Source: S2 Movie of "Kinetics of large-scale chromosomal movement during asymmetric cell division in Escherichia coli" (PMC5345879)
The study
The authors use time-lapse phase contrast and fluorescence microscopy of live Escherichia coli to study how chromosomes are partitioned when the division plane is misplaced. They use a ΔslmA ΔminC ΔzapB mutant, which lacks several systems that position the division ring, so division planes are often off-centre.

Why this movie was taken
It follows one mutant cell (strain JM30), the example cell of the paper's Fig 1, and its daughters over a longer period than the main figure. Cells are under an M9-glycerol agarose slab, at 28°C (slow growth). Single panel: grey is phase contrast; red is HupA-mCherry, a largely non-specific DNA-binding protein used to label the chromosomes (nucleoids). The caption does not state the colours; they are taken from Fig 1 and its companion movie. The printed clock runs from 0 to 376 min in 48 frames, about 8 min apart. In Fig 1, time zero is when a constriction appears in phase images; the movie clock probably matches, but this is not stated. Scale bar 2 µm.

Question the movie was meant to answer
What becomes of each of the two daughters of this cell over the following hours, and how is the chromosome label distributed among the cells?

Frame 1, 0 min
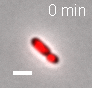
This E. coli cell is late in an off-centre division, and it already holds chromosome on both sides of the division plane. Normally the FtsZ ring assembles at midcell: MinC blocks it near the poles, SlmA blocks it over the nucleoid, and ZapB helps link the ring to the chromosome terminus through ZapA and MatP. With all three systems lost, only a weak midcell bias is known to remain in slow-growing cells (PMC4125044). At the septum, the motor FtsK can pump trapped DNA across, and XerCD resolves linked termini.

Here the envelope has pinched about two-thirds of the way along a cell of about 3.5 µm, leaving one compartment roughly twice as long as the other. HupA-mCherry shows an elongated nucleoid in the large compartment and a compact one in the small compartment, close to the constriction, with a DNA-poor outer pole. The companion movie of this cell (S1) ends in this same arrangement, so the present clock probably starts about an hour after constriction appeared. In it the small compartment begins almost free of label, gains it across the constriction mainly over 24-44 min, then levels off near 0.3 of the total. FtsK pumping is a likely cause, but neither movie shows it. The label is weak at the neck, though a thin DNA strand could still cross undetected. Whether the cytoplasms are sealed, and whether the small compartment holds a complete chromosome, cannot be told here.

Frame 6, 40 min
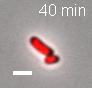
The two daughters have finished dividing, or very nearly so, and are coming apart. From about 16 min the small daughter swings around the junction, until by 40 min it lies at a clear angle to its sister though still touching it. A shared, rigid cell wall would resist such a hinge, so the septal peptidoglycan has probably been split, in E. coli by amidases activated through EnvC and NlpD. Cytoplasmic sealing probably came first.

Each daughter keeps its own HupA-labelled nucleoid, with no visible bridge or bulk transfer of DNA between them, although small amounts moved by FtsK would escape notice. Both daughters grow by a similar proportion: the large one by roughly a quarter, its nucleoid stretching toward the old pole, and the small one by roughly a fifth. A slight waist in the large nucleoid at 40 min may be early separation of sister chromosomes, but it is only one frame and the label is bright enough to saturate the display there. The small daughter keeps a single compact nucleoid, so whether it inherited a complete chromosome remains open.

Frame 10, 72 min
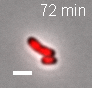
The large daughter is probably separating sister chromosomes. Its HupA-labelled nucleoid stays continuous through most of the interval, then by 72 min forms two lobes joined by a narrower middle, which strengthens the earlier hint of a waist. Replication and the movement of sister origins apart would produce this shape as the cell elongates, here from roughly 2.9 to 3.4 µm. The cell also bends at the waist, with an indentation mainly on one side. This could be the start of a new septum, but bending alone could explain it, so a second division is not yet established.

The small daughter barely lengthens and continues to pivot until it lies against its sister's new pole, still in contact. Its nucleoid remains single, with somewhat weaker and less sharply bounded label. Dilution, bleaching or loosening of the DNA could each contribute, so this is not evidence of DNA loss. Slow growth fits either an incomplete chromosome or simply a small newborn cell with less biosynthetic capacity.

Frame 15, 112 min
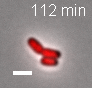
The large daughter is dividing again, this time close to its middle, which settles the earlier doubt about whether its bend marked a new septum. The indentation deepens on both flanks, most clearly from 88 to 96 min, and by 112 min the cell is two rod-shaped halves of about 2 µm each, meeting at an angle. A septal ring probably drives this. Even without MinC, SlmA and ZapB, the ring can evidently form near midcell, perhaps because the DNA-poor gap between segregating nucleoids still favours it.

HupA-mCherry now marks a separate nucleoid in each half, with little label at the neck, so bulk sister separation accompanies constriction. Sealing and a residual DNA thread cannot be judged.

The small daughter lengthens slightly, from about 1.6 to 1.8 µm, and keeps one nucleoid, so it is alive but lagging. All nucleoids dim, which suggests bleaching or dilution rather than DNA loss.

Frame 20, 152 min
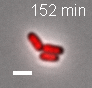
The large daughter is completing its division, giving three separately outlined cells. A dark, label-poor gap opens at the junction from about 128 min, and the outer granddaughter then swings to a steeper angle, still touching its sister. As after the first division, this hinging suggests that amidases are splitting the septal wall. Each granddaughter keeps one nucleoid with no visible bridge, so the bulk DNA has parted, though HupA would miss a thin thread.

All three cells elongate slowly by roughly a tenth: the granddaughters reach about 2.3 µm and the small daughter about 2.0 µm. "Lagging" in my last note therefore needs qualifying: the small daughter is behind in size and division, but its proportional growth is now similar. Its lengthening nucleoid weakens the case for a severely incomplete chromosome, although inherited proteins can support growth for a while. Replication could be under way, but no nucleoid has clearly split into two lobes, which would be the stronger test.

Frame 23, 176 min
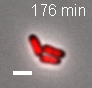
All three cells keep growing through what looks like the early part of a new cell cycle, and none has begun to divide. The granddaughters lengthen to about 2.4 µm and the small daughter to about 2.2-2.3 µm, each by roughly a tenth. The small daughter has thus kept pace for a second interval, which further weakens the case for a badly incomplete chromosome, though it is not yet proof.

HupA-mCherry still marks one unsplit nucleoid per cell. In the outer granddaughter, the DNA-poor cap at its older pole becomes more evident, while the nucleoid stays close to its newest pole. New cytoplasm is perhaps accumulating faster than the nucleoid expands, but tilt or focus could exaggerate the cap.

The cells also rearrange: the outer granddaughter pivots until its newest pole reaches the small daughter, and a wedge opens between small daughter and inner granddaughter. Growth against neighbours and agarose probably drives this, consistent with separated walls.

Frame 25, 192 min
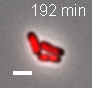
The small daughter is separating its nucleoid into two, the stronger test I was waiting for. HupA-mCherry narrows near midcell at 184 min and resolves by 192 min into two compact lobes of similar size, with weaker label remaining between them. Replication in this cell, followed by sister separation, is the likeliest cause. The even split near midcell strongly favours a functional, probably complete chromosome after the off-centre division, although HupA cannot verify every locus.

A shallow indentation forms beside the gap as the cell reaches about 2.3-2.5 µm. It may be an early FtsZ-driven septum, but it is too slight to be sure. The earlier lag now looks like a small newborn needing more time to grow before dividing.

The younger granddaughters also lengthen, the inner to about 2.7 µm, but each keeps an unsplit nucleoid. These sisters were about equally bright near 136 min, yet the outer one has since brightened while the inner one has dimmed. Both nucleoids come from one division near midcell, so unequal HupA supply or dilution is a likelier cause than a gross DNA difference. The inner one's DNA-poor cap, away from its sister, grows clearer as its nucleoid stays nearer the opposite pole.

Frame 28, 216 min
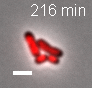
The small daughter is dividing close to its middle, so the indentation I doubted at 192 min was an early septum. The notch deepens by 208 min, and by 216 min the cell is two halves of about 1.3 µm each, hinged at roughly 150°, which suggests septal wall splitting is beginning. Each half holds one compact HupA-labelled nucleoid, with almost no label at the neck. This further supports the small daughter having inherited a functional chromosome, although a fine DNA thread or minor losses would be missed.

It divides at only about 2.5 µm, against 3.7-3.9 µm for its sister, so division did not wait for one fixed length. The lengths added since birth look similar, about 1.2 and 1.4 µm, as an adder would give. Two cells cannot establish a rule, however, and E. coli growing slowly in M9 glycerol has been found closer to sizer-like control (PMC11137094).

In the inner granddaughter, now about 3 µm, HupA-mCherry thins gradually near midcell from 200 min and the cell bends there. Chromosome segregation is probably under way, but neither granddaughter's nucleoid has clearly split.

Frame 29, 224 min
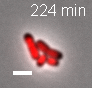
The small daughter's two offspring are coming apart, probably because amidases are splitting the septal wall between them, as after the earlier divisions. Within 8 min the half nearer the outer granddaughter swings sharply, tightening the hinge from roughly 150° to 115°. Such a quick turn is more likely stored mechanical stress being released than growth alone. Each half keeps one compact HupA-labelled nucleoid, closer to its newest pole and leaving a DNA-poor outer cap, with no bridge visible at the junction. Complete cytoplasmic sealing still cannot be confirmed.

The inner granddaughter bends more sharply near its middle, with a clearer notch on its outward flank, and HupA-mCherry thins at the bend by roughly a fifth. Its mother showed a similar bend before dividing, so a septum with sister separation is plausible. Label still runs through the bend, though, and contact with the moving neighbours could also flex the cell. Its older-pole cap stays distinct. The outer granddaughter shows no nucleoid split.

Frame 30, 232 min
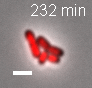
The inner granddaughter now appears to be separating its chromosomes and dividing near its middle, which makes contact with neighbours a less likely sole cause of its bend. The notch on its outward flank sharpens, a darker cleft appears on the opposite flank, and HupA-mCherry thins at the bend, leaving one nucleoid lobe in each half. Some label still spans the neck, so sister DNA may not be fully apart, although blur from the two lobes could also fill it. Septal ring constriction is probably proceeding while the last DNA is cleared; FtsK could help, but its action is not visible here.

The outer granddaughter, at roughly 3 µm, extends its nucleoid farther into its older-pole cap. A faint mid-cell waist could be early sister separation, but one frame is not enough to call it.

The small daughter's two offspring barely change: each keeps a compact nucleoid, and the fast hinging has slowed, as expected if the stored stress was released in the previous interval.

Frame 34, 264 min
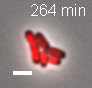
The inner granddaughter's division has advanced: its two halves now look like separate rods, each growing to about 2 µm. HupA-mCherry is nearly absent at their junction from 240-248 min, so the label across the neck at 232 min was probably the last bulk DNA clearing or blur. Sealing remains unproven.

Both halves carry dimmer, more evenly spread label than their neighbours, and the dimness descends from their mother. Between 112 and 232 min the inner granddaughter's total HupA rose by only about 15% while its area grew by half, whereas its outer sister's label nearly doubled. Slower accumulation of HupA, diluted by growth, therefore explains the dimming better than DNA loss, especially as the dim cell went on to separate its nucleoid and divide. What made the sisters differ is not visible.

The outer granddaughter reaches about 3.5 µm, and by 264 min its nucleoid narrows roughly a third of the way from its older pole, where the cell also bends slightly. Sister separation is likely; another off-centre septum is possible but unconfirmed.

The small daughter's offspring elongate with unsplit nucleoids; the one beside the outer granddaughter swings almost parallel to it.

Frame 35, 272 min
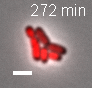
The outer granddaughter is now dividing off-centre, so the bend I left unconfirmed at 264 min was probably an early septum. Both flanks pinch about a third of the way from its older pole, marking out compartments of roughly 1.3 and 2.5 µm, close to the asymmetry of the founding division. With MinC, SlmA and ZapB all missing, such a recurrence is plausible: this lineage has placed septa both near midcell and well away from it.

HupA-mCherry thins at the neck, leaving a short lobe in the small compartment and a long one in the large. The short lobe also dims relative to the long one. DNA may be shifting toward the larger compartment, perhaps with FtsK helping at the septum, but bound HupA could redistribute or focus could differ, and one interval cannot decide. Some label still spans the neck, so separation may be incomplete.

The other four cells barely change, each keeping an unsplit nucleoid.

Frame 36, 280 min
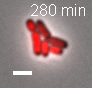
The outer granddaughter is finishing its off-centre division, with the bulk DNA now cleared from the septum. Both flanks pinch more deeply, and HupA-mCherry falls away at the neck, so the label still spanning it at 272 min was probably the last bulk DNA leaving, or blur. The compartments stay near 1.3 and 2.5 µm, as expected if the septum closes in a fixed place.

The short lobe draws back from the neck into a compact nucleoid, while the long one fills out to a blunt end beside the septum. This looks like two DNA masses each settling into its own compartment. The short lobe does not dim further, which weakens my suggestion of DNA shifting toward the larger compartment; small FtsK-driven transfers would still be missed. As in the founding division, the small compartment keeps substantial DNA, though its completeness is unknown.

The other four cells keep unsplit nucleoids and barely grow.

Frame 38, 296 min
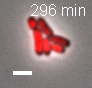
The outer granddaughter's two compartments are moving from constriction to separation. The neck narrows further and a dark, label-poor gap now lies between them, so the septum is probably closed or nearly so. The small compartment also begins to turn about the junction, by roughly 10° since 280 min, which may be the first sign that the septal wall is splitting. Each keeps its own HupA-labelled nucleoid with no visible bridge. The small one's is compact and set back from the new pole, with no progressive loss of label that would suggest bulk DNA being pumped out. The large one grows slightly, to about 2.6-2.7 µm, and its nucleoid fills most of its length without splitting.

The small daughter's offspring lengthen a little, each with an unsplit nucleoid.

In the dim rod beside the new small compartment, label reaches farther into the formerly DNA-poor outer pole. Its nucleoid is probably expanding as the cell grows, although a focus shift could contribute. Its sister keeps a clear DNA-poor cap.

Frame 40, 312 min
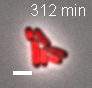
The outer granddaughter's two compartments now behave as separate growing cells. The small one continues to turn about the junction, by a few more degrees, and lengthens slightly to about 1.4-1.5 µm; the large one reaches about 2.8 µm. No HupA-labelled bridge crosses the dark neck. The small cell's nucleoid stays compact beside a DNA-poor cap at its outer, older pole, as in its mother earlier, and its label strengthens a little rather than fading. That argues against wholesale DNA loss, but short-term growth can run on inherited proteins, so it does not prove a complete chromosome.

The large cell keeps a DNA-poor cap at the pole away from the septum, and its long nucleoid does not divide.

The small daughter's offspring and the dim rods grow little and keep unsplit nucleoids. In the rod beside the small compartment the label now spreads fairly evenly along the cell, with no displacement large enough to call a nucleoid shift.

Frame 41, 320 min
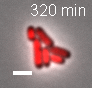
The small cell left by the off-centre division is now swinging clear of its long sister. It turns by about 10° in these 8 min, bringing the total since 280 min to nearly 30°, and comes almost into line with the long cell. A rotation sustained over five frames suggests that the septal wall is being split, probably by the same amidases as before. Its nucleoid stays compact and bright.

The long cell may be starting to separate sister chromosomes. A shallow notch appears on the flank facing its neighbour, nearer the recent septum than the opposite pole, and its formerly straight HupA-labelled nucleoid narrows slightly and bends there. Replication and sister segregation, perhaps with an early FtsZ ring, would fit a cell already about 2.9 µm long. Contact with the neighbour could also flex it, and saturated label would hide a shallow gap, so one frame cannot decide.

The dim rods and the small daughter's offspring keep unsplit nucleoids and grow little.

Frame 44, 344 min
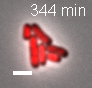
The long cell from the off-centre division keeps growing, from about 2.9 to 3.1-3.2 µm, but does not yet commit to another division. The flank notch fades, and although HupA-mCherry thins slightly there again at 328-336 min, by 344 min its nucleoid looks straight and continuous. Early sister separation is therefore neither supported nor excluded, since label this bright saturates the display and could hide a shallow gap; bending against its neighbour remains an alternative.

Its small sister swings on to nearly parallel, and their newest poles begin to overlap side by side. This sliding is good evidence that the septal wall has split, and no DNA bridge spans them. The small cell grows little and keeps a compact, bright nucleoid.

The small daughter's two offspring are growing apart in pace. The one beside the long cell has reached about 2.1 µm, along with its nucleoid, while its sister remains near 1.4-1.6 µm with a DNA-poor outer cap. They were born about equal in length, so unequal growth, not unequal division, made the difference; its cause is not visible.

Both dim rods elongate. In the one farther from the small cell, label dips slightly at mid-nucleoid at 336 and 344 min, possibly the first sister separation. Continued growth still argues against severe DNA loss.

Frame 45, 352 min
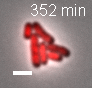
Both dim rods are probably starting to separate sister chromosomes. HupA-mCherry dips by nearly a fifth at mid-nucleoid in each, deeper than the slight dip seen before in the one farther from the small cell. The other rod, beside the small cell, also bends a little there, which contact with neighbours could explain. The label is dimmer and softer in every cell in this frame, so focus has probably slipped, but blur would fill a gap rather than create one.

The long cell from the off-centre division may also be reorganising its nucleoid. Its label becomes uneven, with denser regions near the middle and toward the pole away from its small sister and a weaker zone between them. Part of this may simply be exposed because the label no longer saturates the display, and no flank clearly pinches.

The neighbouring offspring of the small daughter shows a slight mid-nucleoid waist, possibly early segregation, though this is one frame. Its slower sister keeps a compact nucleoid beside its DNA-poor outer cap. The small cell's nucleoid is unsplit.

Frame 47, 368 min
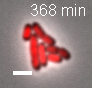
Both dim rods now seem to be entering division near their middles, about 130 min after their own separation and close to their mother's interval of about 120 min. The one farther from the small cell is clearer: a notch starts at 360 min, and by 368 min it bends into two halves with a HupA-labelled lobe in each and weak label between. In its sister, the bend noted at 352 min sharpens and the mid-nucleoid gap deepens less far, suggesting an earlier stage. FtsZ-driven septation alongside sister separation is likely, and it follows the mid-nucleoid thinning already present in both at 352 min. This strengthens the case that both carry functional chromosomes, so their dimness probably reflects HupA level or DNA packing rather than severe DNA loss.

The long cell reaches about 3.5 µm. Its label again shows a weaker zone between the middle and the pole away from the small cell, near where one appeared at 352 min. The dip is shallow and no flank pinches, so sister separation is plausible but unproven. Its neighbour's waist is no longer visible. The small cell tilts outward with its compact nucleoid intact, and the small daughter's offspring remain undivided.

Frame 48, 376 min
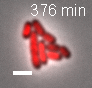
Both dim rods are now clearly dividing near their middles. In the rod beside the small cell, the bend has become a notch within 8 min, and HupA-mCherry that still bridged it at 368 min now parts into two lobes. Its sister is further along, with a darker, label-poor gap between its halves. Septal constriction and sister separation are probably proceeding together, as in their mother, though sealing and fine DNA threads remain invisible. The long cell keeps its shallow weak zone toward the far pole without pinching. The small cell keeps its compact, bright nucleoid.

The small daughter's two offspring end very unequal. The one beside the long cell has about doubled since 224 min, to roughly 2.35 µm, with a faint mid-nucleoid dip, while its sister has grown by only about two-fifths, to roughly 1.6 µm.

Over the movie, both founding daughters gave rise to growing lineages, and no compartment lost its HupA-labelled nucleoid. The founding small daughter's own segregation and division strongly suggest it inherited a functional chromosome despite the misplaced septum, although one of its offspring grows slowly for reasons not visible here. The later small cell has grown but not divided, so its chromosome content stays unresolved. HupA alone cannot measure how much DNA each off-centre septum passed.

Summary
Division and chromosome segregation stay coordinated in this *E. coli* lineage although MinC, SlmA and ZapB are missing. FtsZ-driven septa probably form in loosely chosen places, and the bulk label clears the neck as each one constricts. At 0 min the founder, already late in division, is pinched about two-thirds along its length with HupA-labelled nucleoid on both sides, and the daughters hinge apart by 40 min. The large daughter separates its nucleoid (64-96 min) and divides near its middle (88-152 min). The small daughter grows, splits its nucleoid (184-192 min) and divides near its middle (208-224 min). The inner granddaughter also divides near its middle (232-264 min). The outer one divides off-centre again (264-296 min), leaving compartments of about 1.3 and 2.5 µm. Both inner-granddaughter offspring are dividing by 376 min, when six cell bodies remain, two of them dividing. The small daughter's offspring start equal, but by 376 min one has doubled and the other grown by about two-fifths. No compartment visibly lost its nucleoid. Replication, sealing and FtsK activity were not seen directly.

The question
The movie clearly answers the daughters' fate: both survive, grow and divide. The large daughter's division shows from 88 min and the small daughter's from about 192 min, and each line can be followed frame by frame.

It answers label distribution only partly. Every cell carries a nucleoid, and no bulk bridge persists across either off-centre septum. How the founding small compartment got its label lies before this movie: in the companion S1 movie, which ends in the arrangement seen here at 0 min, it starts almost empty and gains label across the constriction over about 24-44 min. The small daughter's even nucleoid split then strongly suggests a functional chromosome. HupA does not measure DNA amount: in the companion S3 cell the small compartment's share of DAPI rises from about 0.35 to 0.47 while its HupA share stays near 0.37. The later small cell had not divided by 376 min.

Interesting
1. The small and large daughters add similar lengths before dividing: about 1.2 µm (to 2.5 µm at 216 min) against 1.4-1.5 µm (to about 3.8 µm by 112 min). An adder would do this, yet *E. coli* in slow growth, including M9 glycerol, is reported closer to a sizer (PMC11137094). Confidence is low with two cells; measuring added length in hundreds of unequal sister pairs would test it.

2. Two sisters born by 112-152 min diverge in HupA. By 232 min the outer one's label nearly doubles while the inner one's rises only about 15% as its area grows by half, and the inner one's offspring stay dim yet both divide. Unequal HupA supply with dilution is the likeliest reading; what caused it is unknown. A DNA stain with a second HupA reporter, or labelled origin and terminus loci, would separate protein level from DNA content.

3. An off-centre septum recurs in one granddaughter while its relatives divide near midcell. Chance placement, with the weak midcell bias known in such mutants (PMC4125044), or a bias from an asymmetric nucleoid, could explain this. Recurrence is certain, bias speculative. Imaging FtsZ together with the terminus across many lineages, with wild-type and single-mutant controls, would test whether nucleoid position predicts septum position.

